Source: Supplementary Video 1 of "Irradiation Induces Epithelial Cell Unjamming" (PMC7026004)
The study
The authors grow primary human bronchial epithelial cells at an air-liquid interface, where they form a confluent, pseudostratified layer, expose them to ionizing radiation, and examine DNA damage, barrier integrity, differentiation, cell shape and cell motion.

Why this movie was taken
It compares the layer with and without irradiation. Left panel, labelled Control: time-matched, non-irradiated cells. Right panel, labelled Irradiated: cells given 1 Gy on each of air-liquid interface days 7, 10 and 14. Filming follows the last exposure. The images are phase contrast, taken with a 10X objective; there is no fluorescent marker. One image was taken every 3 min, played at 20 frames per second (1 s of video is 1 h). The caption gives 5 to 8 h after exposure, but the file holds about 259 distinct frames, more than 3 h would need, so the end time is unsure. No clock or scale bar is visible in the first and last frames.

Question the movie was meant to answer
How much do the cells in a confluent airway layer move, and does this differ between control and irradiated layers?

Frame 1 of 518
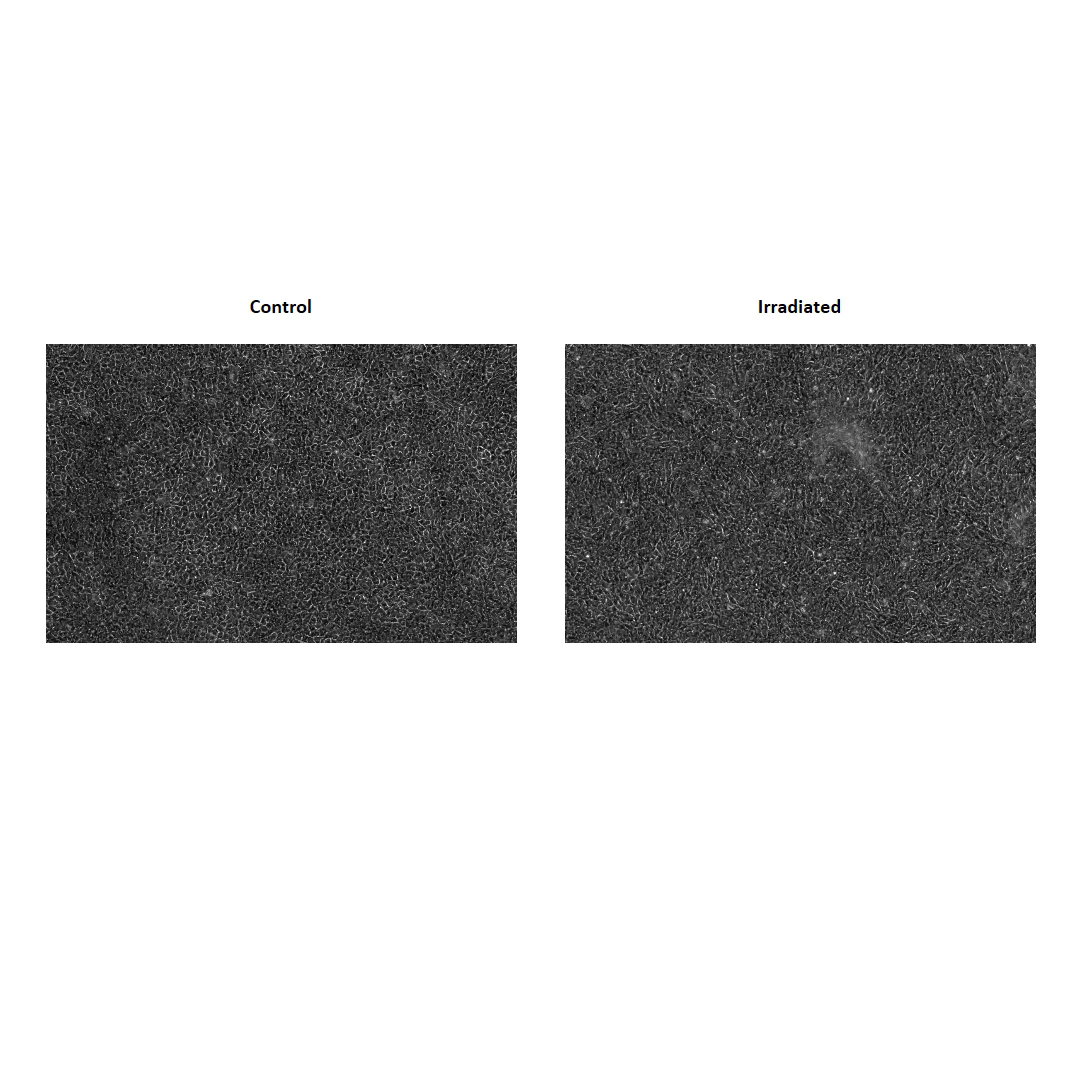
Primary human bronchial cells have built an airway lining here: basal cells anchored to the porous support, with differentiating ciliated and secretory cells reaching the air-facing surface. Tight junctions seal neighbours together, while adherens junctions couple their actomyosin belts, so each cell's movement depends on those around it. In other work, maturing air-liquid cultures become jammed: crowded cells keep their neighbours and barely migrate, whereas stresses such as compression can unjam them, so that cells elongate and flow as cooperative groups without opening gaps. The movie asks whether DNA damage from three 1 Gy doses, given while the layer was maturing, likewise alters this solid-like state.

Both layers start confluent, with no wound or free edge to draw cells into empty space. The control cells form a cobblestone of small, compact polygons, as expected of a packed epithelium. The irradiated cells show less complete outlines, many appearing as short, curved streaks, which may mean elongated or uneven cells, though a different focal level could also break up phase-contrast borders. The hazy arc among them is probably mucus or a raised fold, and the scattered bright specks could be rounded cells or debris. Shape alone cannot reveal motion, so whether either layer is flowing remains open.

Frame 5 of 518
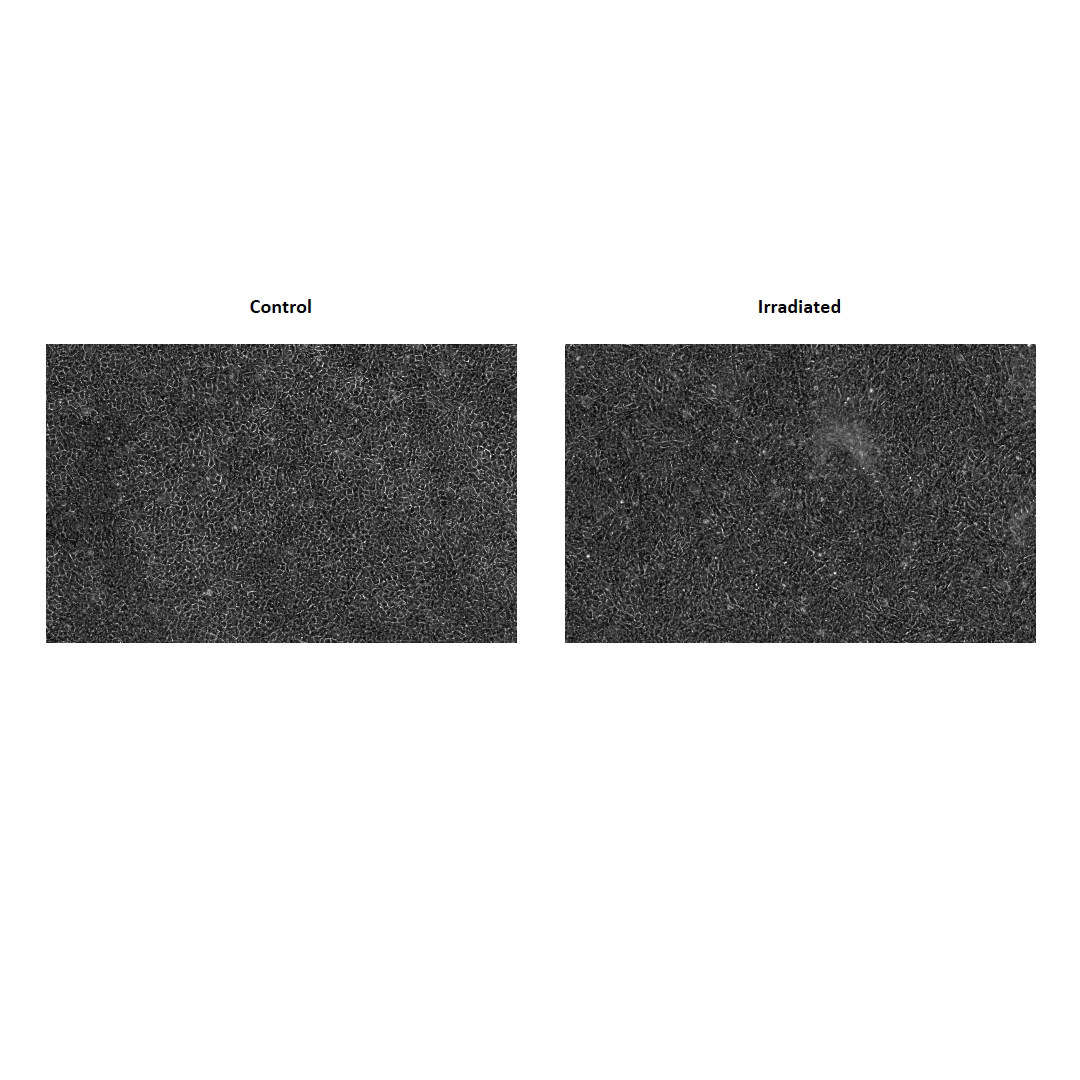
Neither layer visibly rearranges over this interval, which covers only about 6 min if the duplicated frames are counted once. The control cells keep their compact mosaic, and the irradiated cells keep the same broad pattern of curved borders. Small differences in border sharpness are no larger than focus or compression could produce. Even an unjammed airway layer, which in other work moves at micrometres to perhaps tens of micrometres per hour, would shift by only a fraction of a cell in this time, so the stillness does not yet separate jammed from flowing.

The irradiated layer does offer one clue: its bright specks and hazy arc stay in place. Beating cilia can carry loose mucus micrometres per second, so this material is probably attached to the cells or trapped in stationary mucus. That would fit a culture around day 14 whose cilia are still sparse, though cilia cannot be resolved here.

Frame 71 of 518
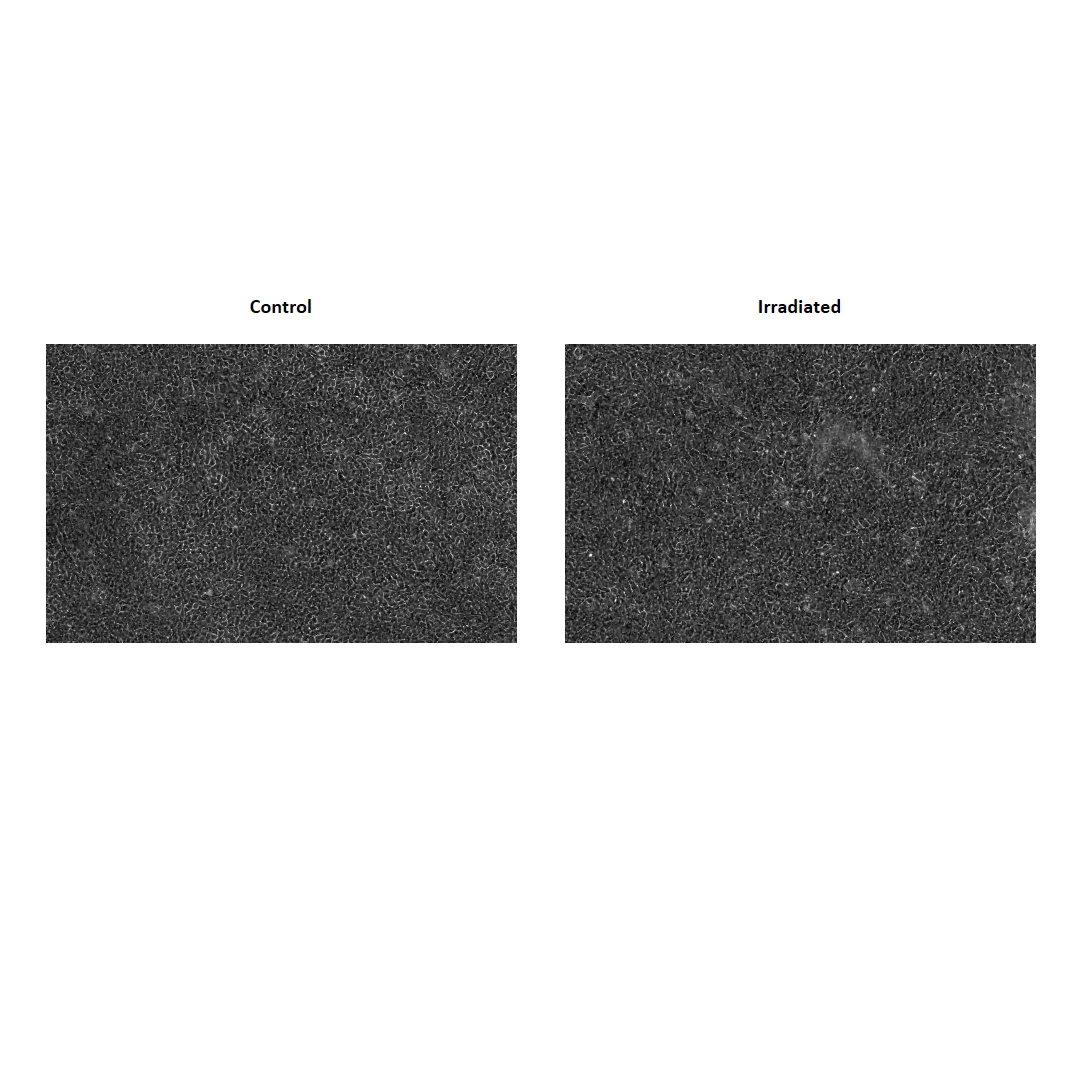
The irradiated layer is flowing in groups, while the control holds its mosaic. Over about 2.25 h (duplicated frames counted once), a group of irradiated cells 10 to 20 cells across, between the arch and the edge haze, moves together toward the edge of view, its fastest members covering nearly two cell widths. A second group slides beneath the arch in another direction, while cells elsewhere advance less than a third of a width. Bright specks between them stay fixed, so stage drift is not the cause.

Cells coupled by junctions would move like this if the sheet were partly unjammed: traction by some drags neighbours along, and no gap opens. In other work, unjammed bronchial cells likewise migrate in cooperative packs with an intact barrier (PMC7542457).

The hazy arch thins to a slanted band and then reopens with two limbs at the same site. Because it is not carried along with the cells beneath it, attached mucus or a fold is likelier than migrating cells.

The control cells shift less than about a tenth of a cell width, mostly at the level of measurement noise.

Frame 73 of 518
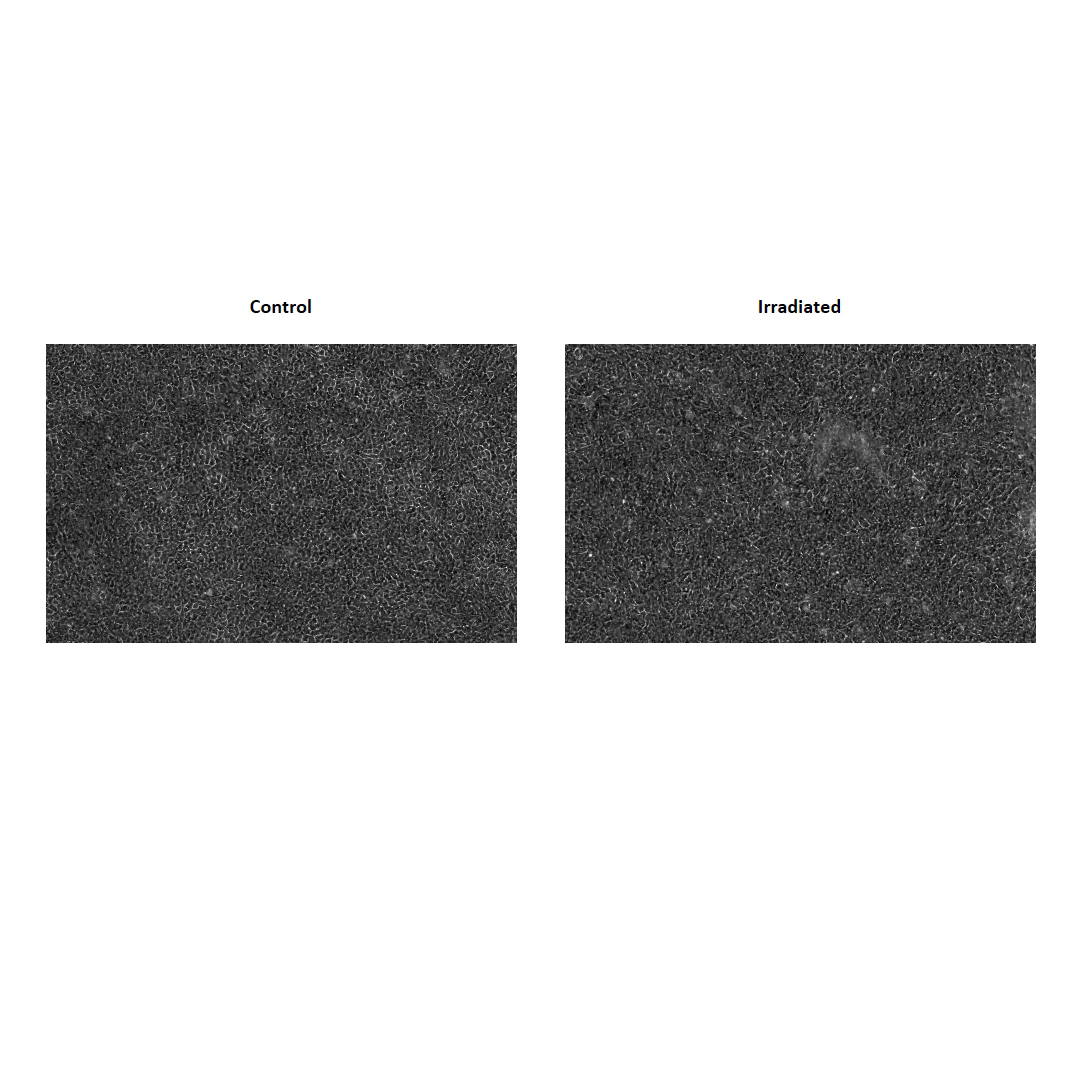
Neither layer visibly rearranges over this interval, which is probably a single 3 min step. The irradiated cells keep the same pattern of short, curved borders, and the arch above them keeps its position and two limbs, with edges only marginally crisper. The control cells hold their compact mosaic.

The arch's persistence into the next image suggests that the reshaping noted earlier was not a one-image flicker. It also argues against loose mucus being swept by cilia, which would carry it out of place within minutes. A slow process fits better: cells gradually hauling on one another through their junctions, or attached mucus creeping or settling, though gradual focus drift is not excluded. Even a cell migrating at 10 µm per hour would advance only about 0.5 µm here, a small fraction of its width, so this pause does not show that the irradiated layer has jammed.

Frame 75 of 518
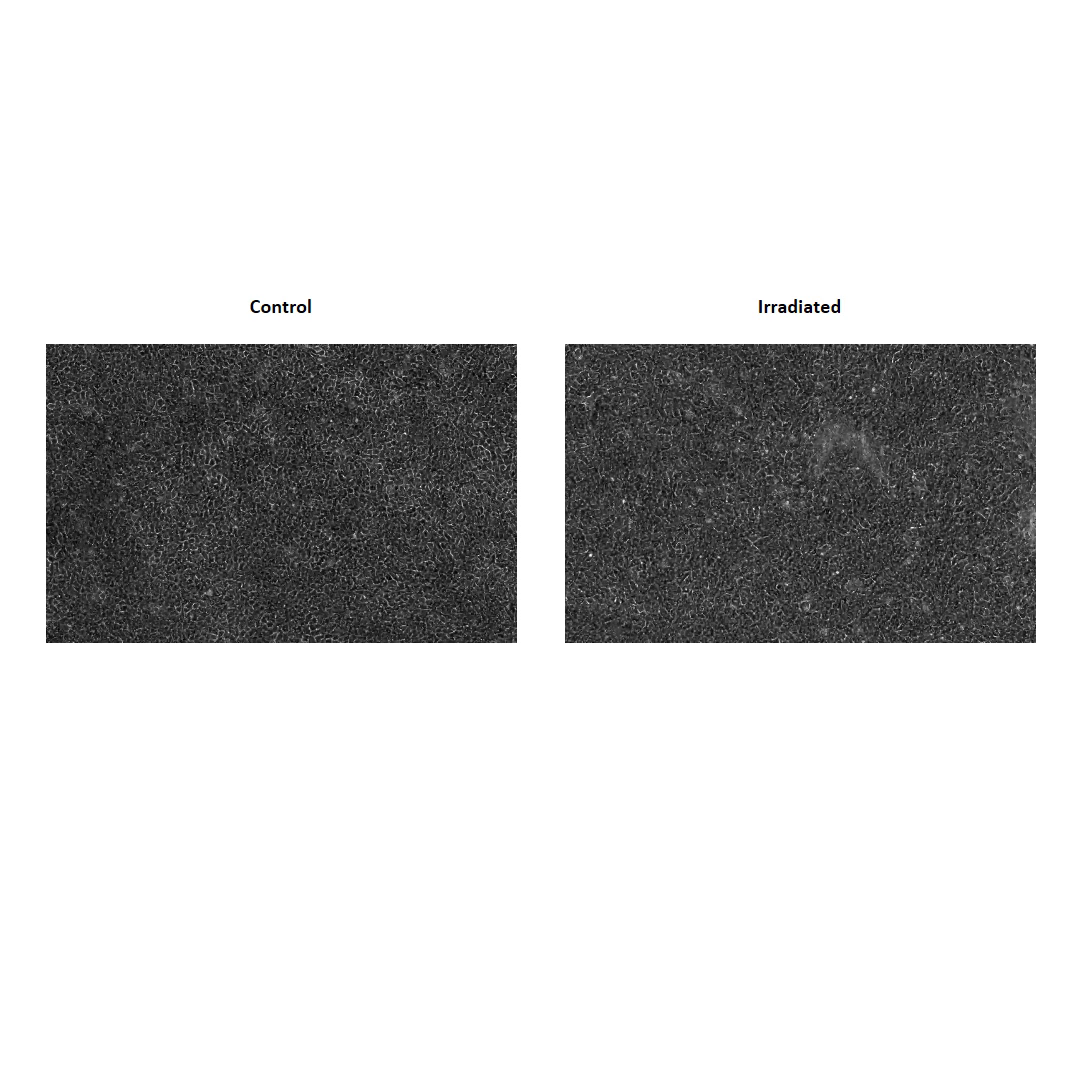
Neither layer visibly rearranges in what is probably another 3 min step. The control cells keep their packed mosaic, with the same brighter and darker patches and the same isolated bright spots among them. The irradiated cells keep their arch and specks in place; the groups seen flowing earlier would advance only a few hundredths of a cell width here, so their motion cannot show.

The control sheet dims and its borders lose contrast nearly everywhere at once, without moving, and the irradiated borders soften too. Cells remodelling their junctions by actomyosin contraction would more likely change in local patches and shift their vertices, so a small change in focus or exposure is the likelier cause. Border sharpness is therefore a poor guide to what the cells are doing, and displacement of borders over many images is the better test of unjamming.

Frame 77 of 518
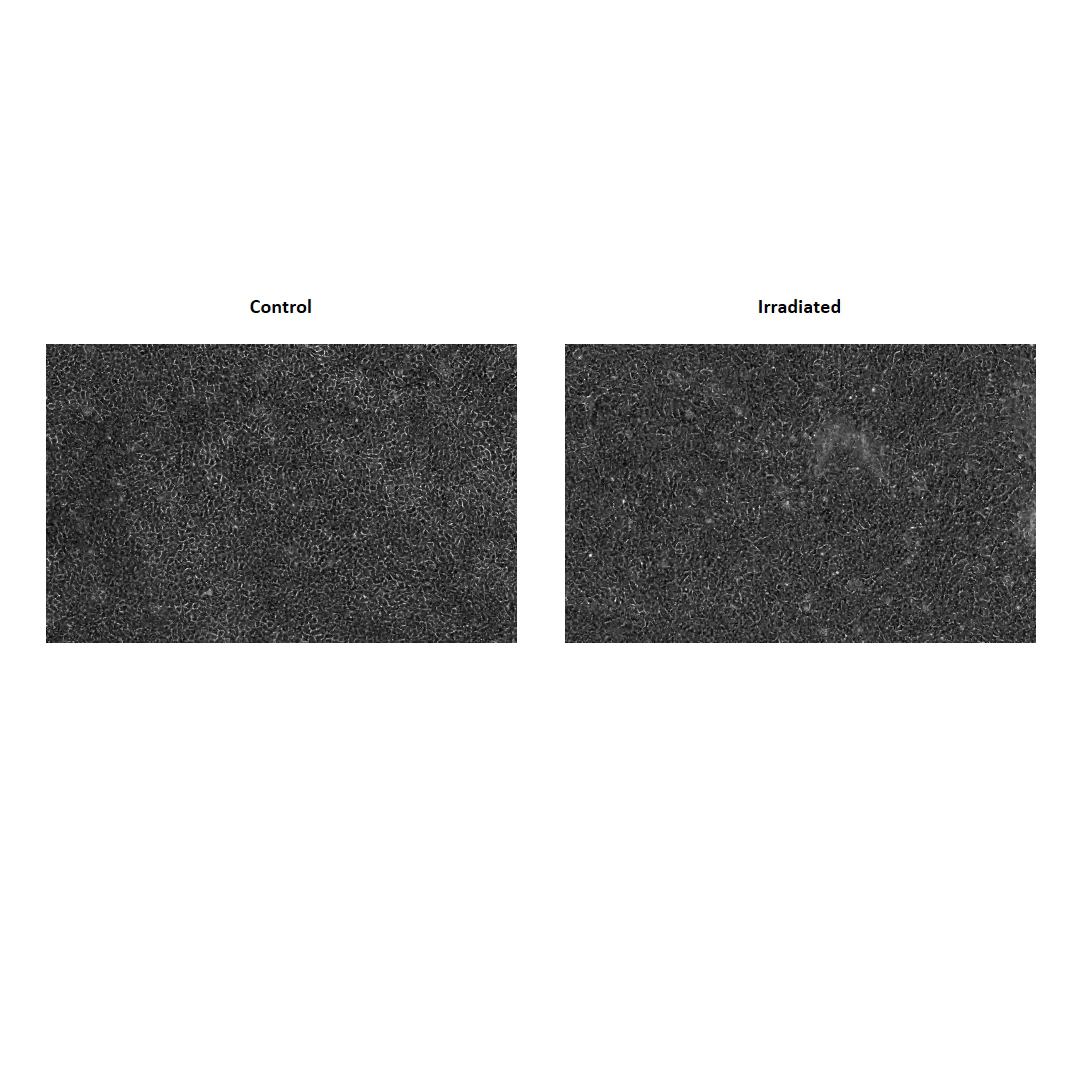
Neither layer visibly rearranges in about 6 min. The control cells keep their neighbourhood pattern, with their brighter patches and the small bright body among them staying in place. Their borders brighten again over much of the sheet without shifting, which supports the earlier reading that a small focus or exposure change, rather than junction contraction, alters their sharpness.

The irradiated cells also keep their pattern of short borders beneath an unmoved arch and specks. That is expected even though groups of them flowed over the previous two hours: at about one cell width per hour for the fastest, they would move a tenth of a width here. To swap neighbours, cells must also shrink one shared junction and grow a new one, which in other epithelia generally takes tens of minutes or longer. The stillness therefore rules out only fast movement, such as loose mucus being swept along.

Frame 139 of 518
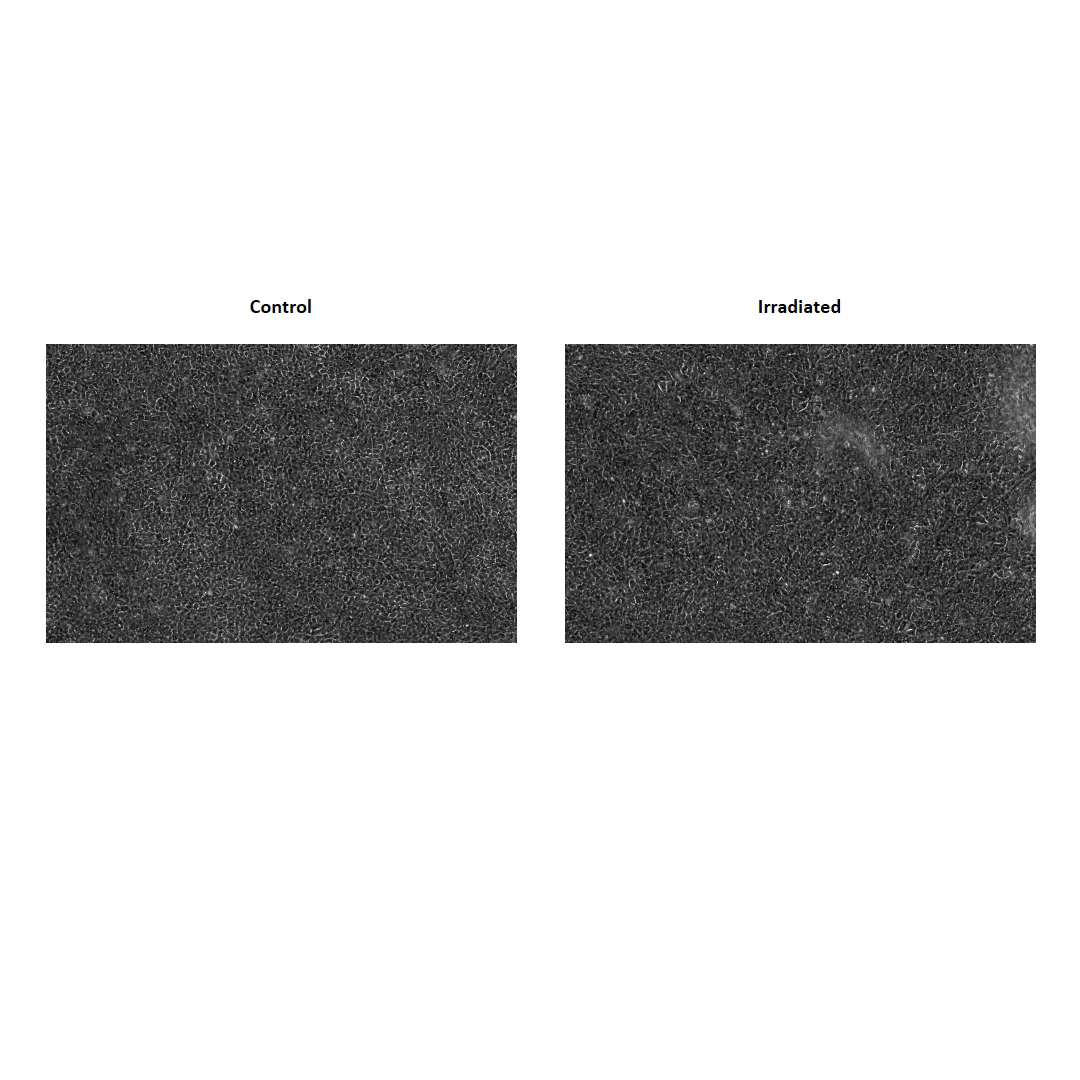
The irradiated layer keeps flowing over about 2 h, now as several separate groups heading in different directions. Cells near the edge patch stream along the edge of view, a group far from the arch moves away from the middle of the sheet, and others near the opposite border move the other way. The fastest cover about one cell width, while cells between groups hardly move. A jammed sheet would not shear like this; a partly unjammed one would, with junctions passing motion to roughly ten neighbours before it dies out.

The arch stays in place while one limb strengthens until a slanted band dominates, and in the second half a haze spreads inward from the edge of view. Mucus hydrating or creeping is a simple explanation. Since cells are also streaming along that edge, local crowding and thickening of the sheet is possible too.

A faint, rounded body about one and a half cells wide also emerges among the irradiated cells. It may be a cell rounding up, or a droplet.

The control cells stay within a few hundredths of a cell width of where they began.

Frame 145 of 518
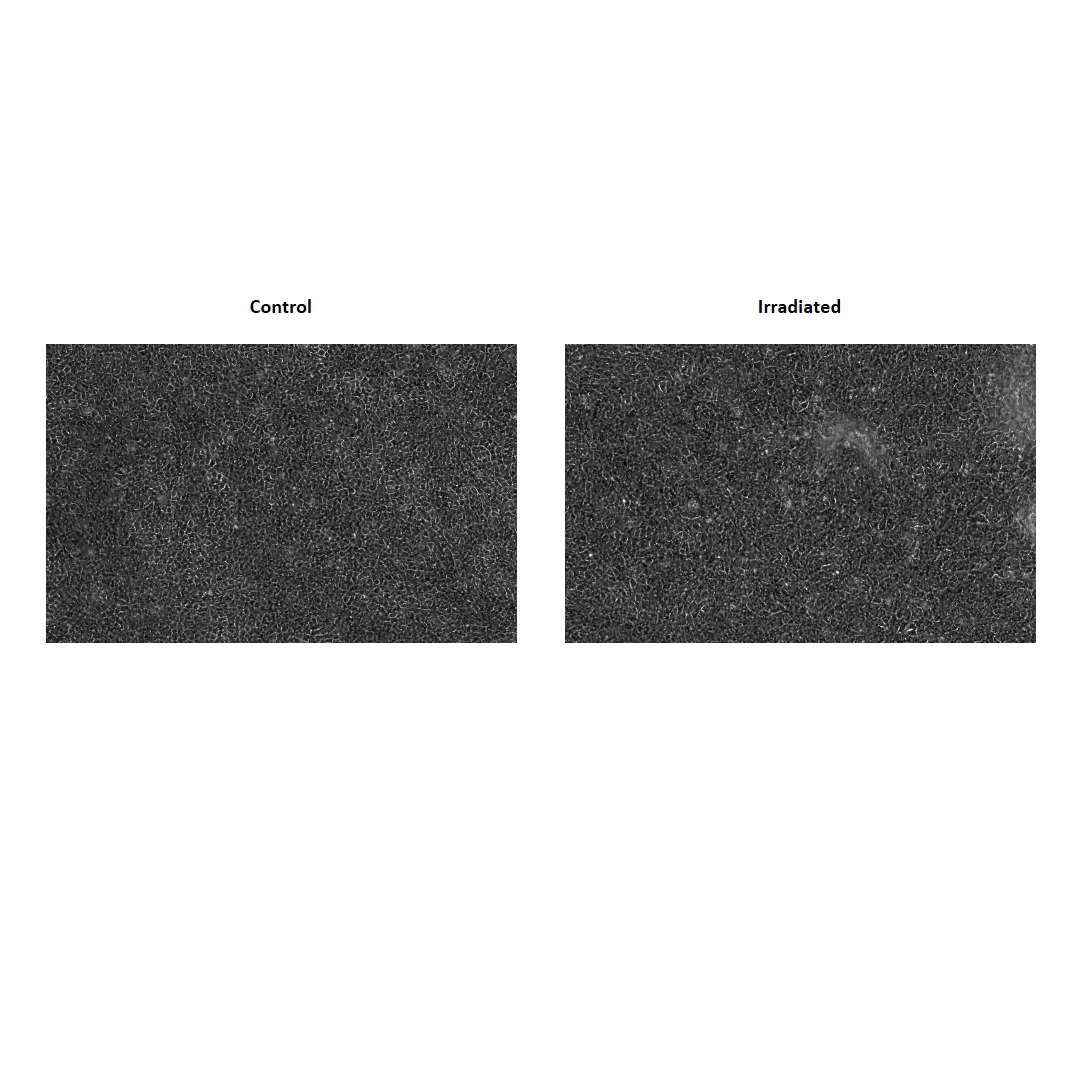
The irradiated layer is nearly unchanged over about 12 min, apart from small advances of its moving groups. The fastest cells shift about a fifth of a cell width, as the streams of the previous hours predict, while most barely move. The slanted band of the arch and the haze at the edge of view hold their places, with only small changes in brightness that focus or slight mucus thinning could cause.

The rounded body among the irradiated cells grows a little brighter at the same site while nearby specks keep theirs, so it was not a one-image flicker.

The control cells keep their compact mosaic with no shift beyond measurement noise. Even this short interval is compatible with the contrast already seen: cells move in the irradiated layer, but hardly in the control.

